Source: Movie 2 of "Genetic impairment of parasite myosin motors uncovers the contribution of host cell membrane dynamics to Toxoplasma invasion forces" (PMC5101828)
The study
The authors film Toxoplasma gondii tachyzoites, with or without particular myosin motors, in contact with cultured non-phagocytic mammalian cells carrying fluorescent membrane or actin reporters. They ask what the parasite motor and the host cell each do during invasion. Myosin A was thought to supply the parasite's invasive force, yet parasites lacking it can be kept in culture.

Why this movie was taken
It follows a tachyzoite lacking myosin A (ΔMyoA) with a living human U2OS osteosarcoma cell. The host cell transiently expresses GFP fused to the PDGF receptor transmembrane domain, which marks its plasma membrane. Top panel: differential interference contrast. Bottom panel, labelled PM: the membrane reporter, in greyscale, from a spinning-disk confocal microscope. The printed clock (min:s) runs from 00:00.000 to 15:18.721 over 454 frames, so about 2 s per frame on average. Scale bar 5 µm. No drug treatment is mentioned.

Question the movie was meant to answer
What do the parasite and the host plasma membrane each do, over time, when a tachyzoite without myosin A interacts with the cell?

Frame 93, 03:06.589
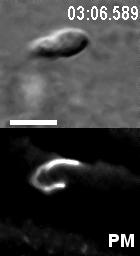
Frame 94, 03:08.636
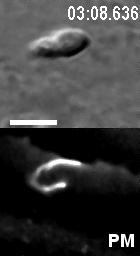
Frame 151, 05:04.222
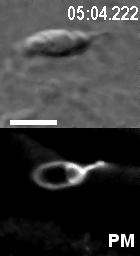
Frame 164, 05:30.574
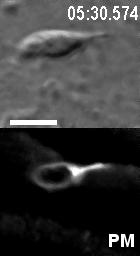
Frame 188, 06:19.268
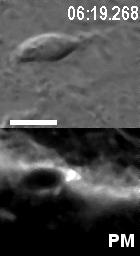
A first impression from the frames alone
Host membrane closes behind the parasite before the probable junction has passed, leaving the rear half in a closed outer pocket. Seen: the two reporter arms meet behind the parasite by about 03:45. A sharp transverse boundary still divides a dark front from a grey, thick-rimmed rear until about 05:26. Inference: the parasite is in two host compartments in series, a forming vacuole ahead of the junction and a macropinosome-like pocket behind it. Enclosure and internalisation are then separate events, about 100 s apart. Host wrapping is the study's theme; the order of the two events, with junction passage inside an already closed pocket, deserves separate attention. One optical plane cannot show that the pocket is sealed above and below.

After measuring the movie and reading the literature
Host wrap closes around a half-entered parasite
In one imaged plane, host membrane closed around a Toxoplasma parasite lacking its main motor while more than half of it was still behind the probable entry ring, and the ring then kept moving along it for about 100 seconds.

What could not be tested comes first: no z-stack, fluid dye or RON label exists for this movie, so sealing of the pocket, identity of the boundary and the force behind passage are all open.

Toxoplasma normally pulls itself through a ring-shaped junction into a pocket of host membrane, the future vacuole. Without myosin A the host helps: actin-rich folds climb over the parasite. The first reader claimed that the folds meet behind it before the junction has travelled down its body.

The pixels support that order. The weakest point of the reporter rim around the rear rises from 14 to 240 grey levels between frames 96 and 112, so the loop closes at about 3:41-3:45. A transverse step still divides a dark front from a grey rear. At closure the front is 31% of the loop by the lumen step or about 43-45% by the rim-brightness steps. The rear then shrinks from 3.6 µm to 0.64 µm by 5:26. The boundary keeps moving after closure, but speed readings disagree: the middle strip is nearly steady, the upper slows, the lower quickens. Contrast is weak at closure, rims are saturated until about frame 122, and DIC outline width did not confirm the waist.

Across ΔMyoA membrane movies the order is clear in 2 of 5. Movie 9 shows it plainly: a bright, actin-carrying basket closes by about 6:11, while a dim invagination grows ahead of the DIC waist until about 9:00 (by eye). Movies 3 and 1 do not show it; Movie 10 cannot be judged. The ΔMyoB/C control shows only the growing front loop, in one parasite.

The best explanation is the nascent vacuole ahead of the junction and a converged ruffle cup behind it. 'Macropinosome-like' is not supported: the fit is tight, the cup shrinks to a remnant rather than budding, wortmannin does not block entry, and the invagination space excludes dextran, although that test did not single out the rear cup.

The paper already describes both membranes and prints this state. Fig. 3a at 3:55 and 5:02 shows a closed basket with a mid-body waist; Fig. 2c uses this event. Its cartoon draws the cup open during passage, and I found no closure time or delay in the text read. What is left as new is small: the timed order and a delay of about 100 s here and 160-175 s in Movie 9.

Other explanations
1. In-plane closure only, ruffle open above or below focus. For: single plane; the paper's cartoon draws the expanding ruffle open at the rear; the authors argue against a sealed macropinosome. Against: the rear lumen is grey and brightens as it shrinks, suggesting membrane over it. Likely 0.7; it changes 'closed pocket' but not the in-plane order.
2. Macropinosome-like, fluid-filled pocket. For: ruffle origin. Against: tight fit in DIC; wortmannin has no effect on entry; the invagination space was dextran-negative in over 200 parasites, although that test does not single out the rear cup; the pocket shrinks to a remnant rather than budding. Likely 0.07.
3. Partition is optical (defocus, tilt, overlapping ruffle). For: weak contrast at closure, scaling and focus changes, no DIC width support. Against: steady rearward travel over 140 s in three strips and in the lower rim step; Movie 9 partition at the DIC waist. Likely 0.07.
4. Entry already complete at closure, the later boundary being ruffle retraction. For: retraction does occur. Against: 55-69% of the loop lies behind the boundary at closure. Likely 0.05.

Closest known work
Nearest, opened: PMC5101828 (source). Same: outer ruffle basket over the rear, inner invagination at the constriction, closed in Fig. 3a. Differs: closure before passage is neither stated nor timed. It cites two-step uptake in phagocytes (refs 5, 22: transient phagosome, then a second vacuole), the closest analogue; those papers did not turn up in my searches and were not opened.
PMC7340009 (opened, passages only): macropinocytosis markers and inhibitor effects in Toxoplasma entry; no live order of wrap and junction in the passages read.
Abstract openings only: PMC4316648 (junction anchored to host cortex); PMC6893294 (junction constriction and F-actin in invasion).
Left as new: the timed order and the delay, in two events.

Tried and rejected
A gradient-maximum lumen tracker jumped to the rear rim for f108-147; replaced by dynamic programming. DIC outline-width minima did not follow the boundary. A flood-fill closure test missed loops visibly closed in Movies 2 and 9, so its zeros do not count. The Movie 9 kymograph axis missed the loop, so Movie 9 timings are by eye and its speed is unmeasured. 'Speed unchanged by closure', in my first draft, is withdrawn: strips and rim steps disagree. 'Macropinosome-like' rejected on the paper's dextran and wortmannin data and the tight fit.

